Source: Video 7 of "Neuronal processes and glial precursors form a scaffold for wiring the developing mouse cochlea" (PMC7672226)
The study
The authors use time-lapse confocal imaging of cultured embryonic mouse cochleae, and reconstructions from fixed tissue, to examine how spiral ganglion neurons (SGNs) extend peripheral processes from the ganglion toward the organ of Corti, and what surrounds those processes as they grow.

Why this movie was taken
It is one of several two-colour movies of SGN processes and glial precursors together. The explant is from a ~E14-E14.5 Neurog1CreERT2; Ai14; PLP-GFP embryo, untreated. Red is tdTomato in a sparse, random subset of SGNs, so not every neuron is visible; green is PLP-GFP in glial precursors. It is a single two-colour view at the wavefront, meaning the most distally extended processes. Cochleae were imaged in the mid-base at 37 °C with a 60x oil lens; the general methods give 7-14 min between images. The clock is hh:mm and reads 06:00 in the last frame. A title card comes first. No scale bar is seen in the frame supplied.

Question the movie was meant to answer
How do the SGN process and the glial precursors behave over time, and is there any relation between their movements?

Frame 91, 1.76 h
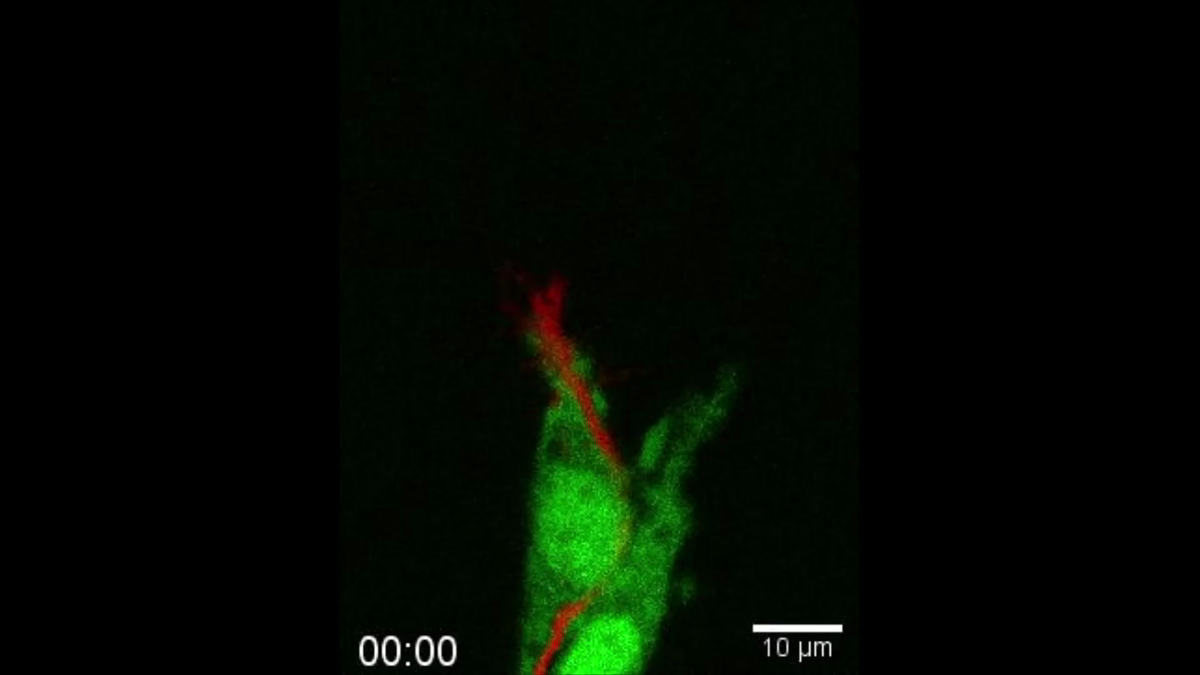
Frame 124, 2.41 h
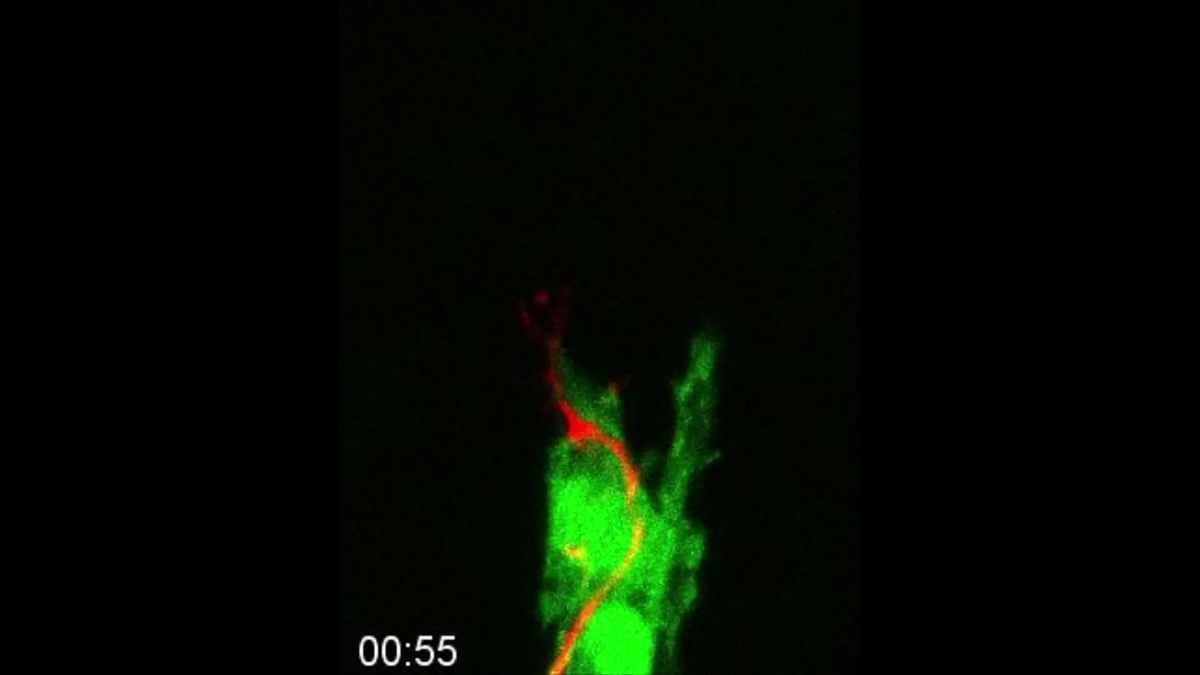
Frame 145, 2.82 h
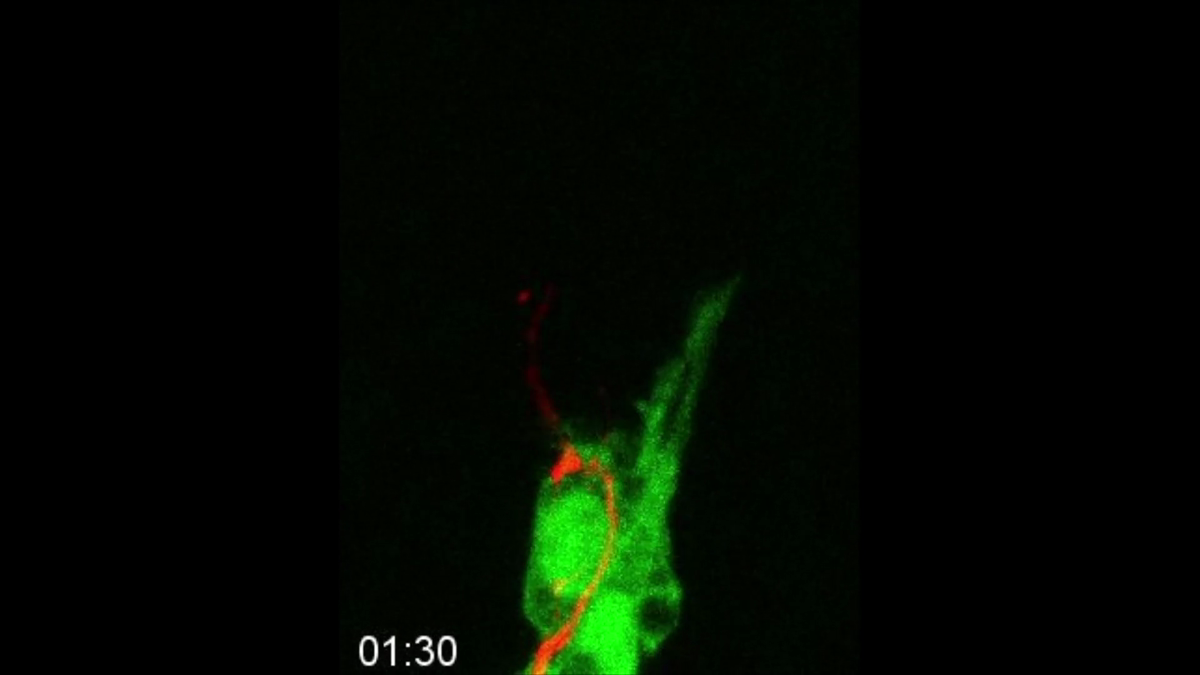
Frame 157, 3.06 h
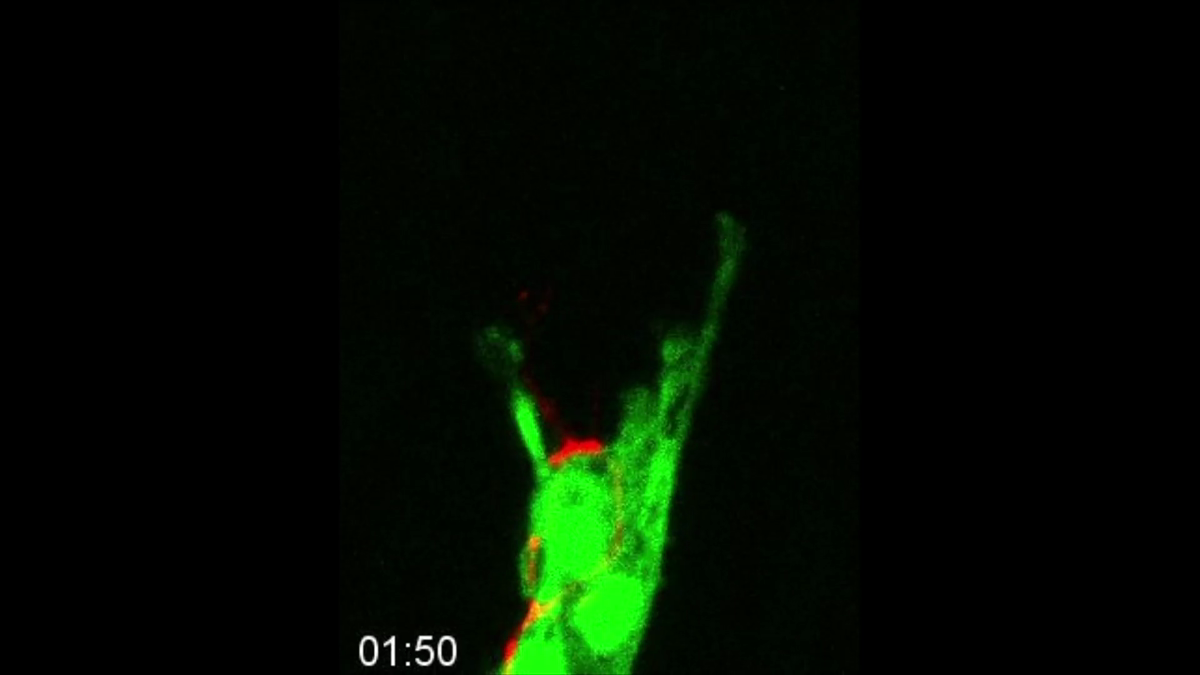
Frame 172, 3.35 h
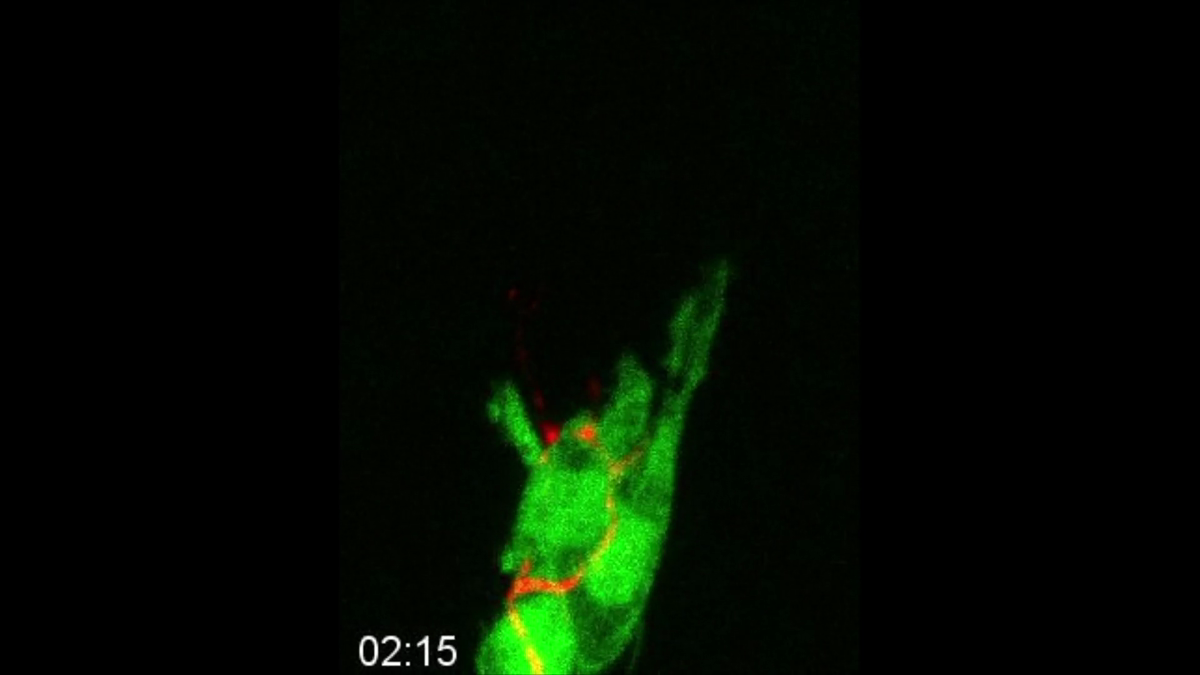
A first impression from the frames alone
The neurite's final course matches the direction the neighbouring glial process already pointed at the start. Seen: at 00:00 the labelled growth cone and the neighbour's process diverge, and the glial process carries no labelled neurite. By 06:00 the growth cone has moved far sideways to the neighbour's side, and the leading glial process has nearly its initial heading, although it was steeper around 02:45-03:30. Inference: the neurite may have been recruited to a direction set earlier by glia. A shared cue, an unlabelled axon or explant flow could give the same result.

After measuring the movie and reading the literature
Nerve fibre switches to a neighbouring glial process
In one movie a growing ear neuron gave up its first path and re-grew beside the neighbouring glial cell's arm, as the authors already report, but the arm's direction at the start did not predict the fibre's final course.

The tests that would show glia direct this neurite cannot be run on these movies: no perturbation, no label for all axons, and one switch. The claimed prediction from the starting direction came out against the reading wherever it could be measured, except for one neurite segment.

The switch itself is real, in 1 of 1 labelled neurite. At 00:00 the neurite points about 23 degrees left and the neighbouring glial process about 38 degrees right. Corrected red signal on the neighbour is near zero for two hours, apart from a brief filopodium, then climbs from 128 pixels at 140 min to 1069 at 150 min. The tip ends about 24 um to the side, and a stationary remnant limits drift to under 2 um up to 155 min.

The glial heading does not hold still. It has an SD of 10 degrees and correlates only weakly with itself after 10 min; the 00:00 value is an extreme. Of four ways to define the final neurite heading, three match 00:00 worse than most other frames and one, the kinked middle segment, matches it well. At the end the neurite only reaches the base of the glial process.

In Movie 9 the final neurite is 33 degrees from the initial glial heading but 5-7 degrees from the late one. In Movie 8 no single initial heading exists. Movies 10 and 11 were not measured.

The best account, at about even odds, is local capture. The first glial process withdraws by about 15 um, a branch leaves the shaft at 130-135 min and lies on the neighbour by 150 min, while a second glial nucleus advances about 18 um. One measurement speaks against a simple version: the first process re-extended by about 13 um by 110 min, and the neurite still did not resume its old path. An unlabelled axon, a shared cue or pulling by the moving cell body remain open. Adhesion and cause are inferred, for this one neurite.

The paper already shows and interprets the event. Fig. 5d is this movie, and its caption says the process "re-aligns along the second, remaining glial process". Fig. 1i addresses labelled and unlabelled neurites in fixed tissue, and the review file concedes the data are correlative. Growth cones following moving glia are described for olfactory ensheathing cells. What remains beyond the paper is the timing of a single branch and of one glial re-extension, so interest is low.

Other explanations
1. Direction set by glia at 00:00 (first reader), about 0.05. For: the process was there first without labelled neurite; the middle neurite segment matches (rank 3 of 73). Against: 3 of 4 heading definitions; glial heading has almost no memory beyond 10 min; Movie 9.
2. Unlabelled pioneer axon on the neighbour's process, about 0.2. For: sparse labelling; raised by a peer reviewer; would explain why the neurite ignored the re-extended left process. Against: no direct evidence. Fig. 1i shows similar percentages behind glia with TuJ1 and tdTomato, which does not exclude an axon here.
3. Shared cue or shared radial direction, about 0.15. For: both head distally. Against: no lateral cue is shown.
4. Tissue flow or pulling by the advancing glial body, about 0.1. For: coincident nuclear advance. Against: rigid drift excluded to about 155 min; nuclei move relative to each other; a new branch is seen.

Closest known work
PMC7672226 (opened): same movie, same switch, same glia-guided reading. Left over: only timing details from one event.
PMC7076157 (opened at passages), review: olfactory ensheathing cells extend about 15 um ahead of growth cones, and a growth cone adheres to and passively follows a moving ensheathing cell (citing Tennent and Chuah 1996; Van Den Pol and Santarelli 2003). Same kind of behaviour, other glia and neurons.
PMC3981815 (opened at passages): without neural-crest Sox10, SGN fibres reach the organ of Corti with disrupted spacing and overshoot. Fits a facilitating role; fixed tissue.
PMC4214607, PMC4457030: search hits only, not opened.

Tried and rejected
Automatic topmost-red tracking failed (jumps between old remnant, filopodia and new tip), so main-movie neurite angles are hand-read. Lagged correlation in the main movie was not run: one switch, n is effectively 1. It was run in Movie 9: 0.29 at 0-20 min, 0.59 at 30-40 min, -0.05 to 0.19 in reverse; too few, autocorrelated points, and the automatic neurite tip jumps between branches (4 to 78 deg). My first report said glial retraction explained the loss of the old branch; re-extension at 110 min weakened that. Drift rejected to 155 min; bleed-through rejected.

